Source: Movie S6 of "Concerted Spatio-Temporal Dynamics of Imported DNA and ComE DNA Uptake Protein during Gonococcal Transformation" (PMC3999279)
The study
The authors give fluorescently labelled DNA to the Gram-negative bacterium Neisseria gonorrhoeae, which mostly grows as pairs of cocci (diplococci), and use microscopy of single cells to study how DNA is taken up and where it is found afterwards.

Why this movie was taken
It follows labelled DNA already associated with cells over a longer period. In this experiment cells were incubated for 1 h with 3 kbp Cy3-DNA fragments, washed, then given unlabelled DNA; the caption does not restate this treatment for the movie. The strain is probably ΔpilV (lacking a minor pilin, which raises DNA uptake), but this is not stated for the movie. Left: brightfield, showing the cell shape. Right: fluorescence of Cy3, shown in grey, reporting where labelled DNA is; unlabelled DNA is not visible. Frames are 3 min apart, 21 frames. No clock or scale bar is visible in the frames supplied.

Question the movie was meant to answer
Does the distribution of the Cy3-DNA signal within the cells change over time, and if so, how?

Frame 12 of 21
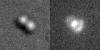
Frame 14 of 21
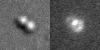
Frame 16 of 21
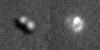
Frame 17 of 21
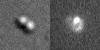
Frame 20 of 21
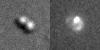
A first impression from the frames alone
The focus travels parallel to the septum at a roughly constant distance from it, then stops near the edge of the junction. Seen: the focus starts near the middle of the septum-facing rim, creeps toward one flank through frame 14, steps farther by frame 15 and then holds through frame 21. By eye, nearly all of the displacement is parallel to the division plane, with little change in distance from the septum. Inference: the DNA cluster may follow a track or boundary at the division site, such as the constricting periplasm or septal wall-synthesis zone, and be caught at the cleft. This would be more specific than free diffusion in the periplasm. Rolling of the pair about its long axis predicts the same direction of motion, so it remains the main rival.

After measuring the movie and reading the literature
DNA cluster shifts sideways along the cell-cell junction
In the one pair of gonococci filmed, a bright cluster of taken-up DNA at the junction between the two cells shifts sideways along that junction to its edge and stays there; the paper already shows this move, and whether the cluster slid inside the cell or the pair rolled slightly is not settled.

What cannot be tested comes first. This is one event in one pair of gonococci, seen in projection every 3 min, with no surface mark, septal marker or perturbation. What moved the DNA is therefore open.

Gonococci store imported DNA between their two membranes, and the source paper argues that it gathers at the septum. In Movie S6 one coccus carries a ring of Cy3-DNA with a dense focus facing its partner. That focus moves 4.2-4.3 px parallel to the septum and no more than 0.5 px along the long axis, staying on the junction line and ending near its edge. A slow creep from frame 11 covers about 2 px, then one 2.75 px step between frames 14 and 15 does the rest; afterwards it nearly holds. It had wandered about 1.3 px along the same direction earlier, and most of the path is unobserved. It is a moving spot and not two spots exchanging brightness up to frame 14: it is narrower than a simulated cross-fade. Brightfield does not jump.

Rolling of the pair about its long axis is the main rival. Against it, the far rim barely changes across the jump: 0.013 with three-frame averages, near the low end of simulated rolls. For it, a third to a half of simulated rolls would pass the single-frame rim test, the dim coccus drifts slowly about 1 px the same way, and signal is lost on the opposite flank. I favour relocation within the junction (about 60%) over rolling (about 28%). A directed septal track has no support: a focus confined to the septum has only this direction left to move.

None of five other movies repeats it (0 of 5). Only S1 and S4 have lasting central foci, and both stay put, but neither uses this treatment.

The paper already reports 'movement of central foci', and Fig. 11d marks this event with an arrow at 42 min, frame 15. It does not measure direction or address rolling. Fig. 10 shows short-fragment foci spread along the septal line in static data. The caption of Fig. S6, the same treatment, describes intensities only. Eight searches found mobile periplasmic ComEA and midcell recruitment of uptake proteins, but no sliding DNA focus. What remains new is a measured direction for a published event, so interest is low.

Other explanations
1. Roll of the pair about its long axis, carrying a fixed focus from face to flank: about 28%. FOR: predicts this direction and a stop at the projected edge; in-plane alignment cannot detect it. The dim coccus shifts gradually about +1 px the same way (its fraction on that side rises from 0.39-0.43 in frames 9-11 to 0.49 at frame 15 and 0.56 at frame 21), and the near half of the loaded coccus loses signal on the opposite side (edge -6.4 to -4.7 px by frame 15), though focus halo contributes. AGAINST: no step at 14-15 in the far rim (3-frame change 0.013) or its side balance (0.498, 0.519, 0.496 in frames 14-16). POWER: with single frames, 32-47% of simulated rolls give a rim step as small as 0.031, so that test alone does not exclude rolling. Single-frame rim step at 14-15 ranks 7th of 20, unremarkable. The dim-coccus test is uninformative (observed 0.066; simulated medians 0.052-0.073).
2. Exchange between two foci, or merging with new signal in the unobserved interval: about 5%. AGAINST: narrow spot at frames 13-14; merging at 14-15 is not excluded.
3. Directed movement along a septal track or wall-synthesis zone: about 5%. No marker, perturbation or resolved path; 0 of 2 central foci elsewhere do it.
4. Drift, display scaling, saturation: about 2%. Frames are rescaled (background 34 to 73, maximum always 255), but this cannot move a centroid 4 px.

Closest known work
NEAREST, opened: PMC3999279 (source). Same cell, same event, arrowed. What is left as new is only the measured direction, its time course, and the rolling question.
PMC3879209 (V. cholerae ComEA, passages read): ComEA-mCherry is mobile in the periplasm and forms foci with incoming DNA; no septal slide in those passages.
PMC8262900 (B. subtilis, passages read): locally mobile ComEA and DNA; no septum-parallel move in those passages.
PMC3764208 (pneumococcal EndA, abstract only): nuclease recruited to midcell; a protein.
PMC10994846 (S. aureus septal synthases, abstract only): processive motion around the division site; an analogy for the track idea only.
Eight searches found no paper on septum-parallel motion of a periplasmic DNA focus.

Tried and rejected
Gaussian-plus-plane fits hit their bounds and were replaced by thresholded centroids. First registration script failed. A raw brightfield difference was joint largest across 13-14 vs 15-16 (0.296, typical 0.26), hinting at a roll; after subpixel alignment it was within the spread (0.179, range 0.142-0.180). Pattern correlation outside the focus path dropped at 14-15 (0.946 vs about 0.98), but that mask included focus halo. The rim test was first taken as evidence against rolling; a roll simulation showed the single-frame version has weak power, so that argument was narrowed. Automatic tracks in S2 and S3 hop between spots.

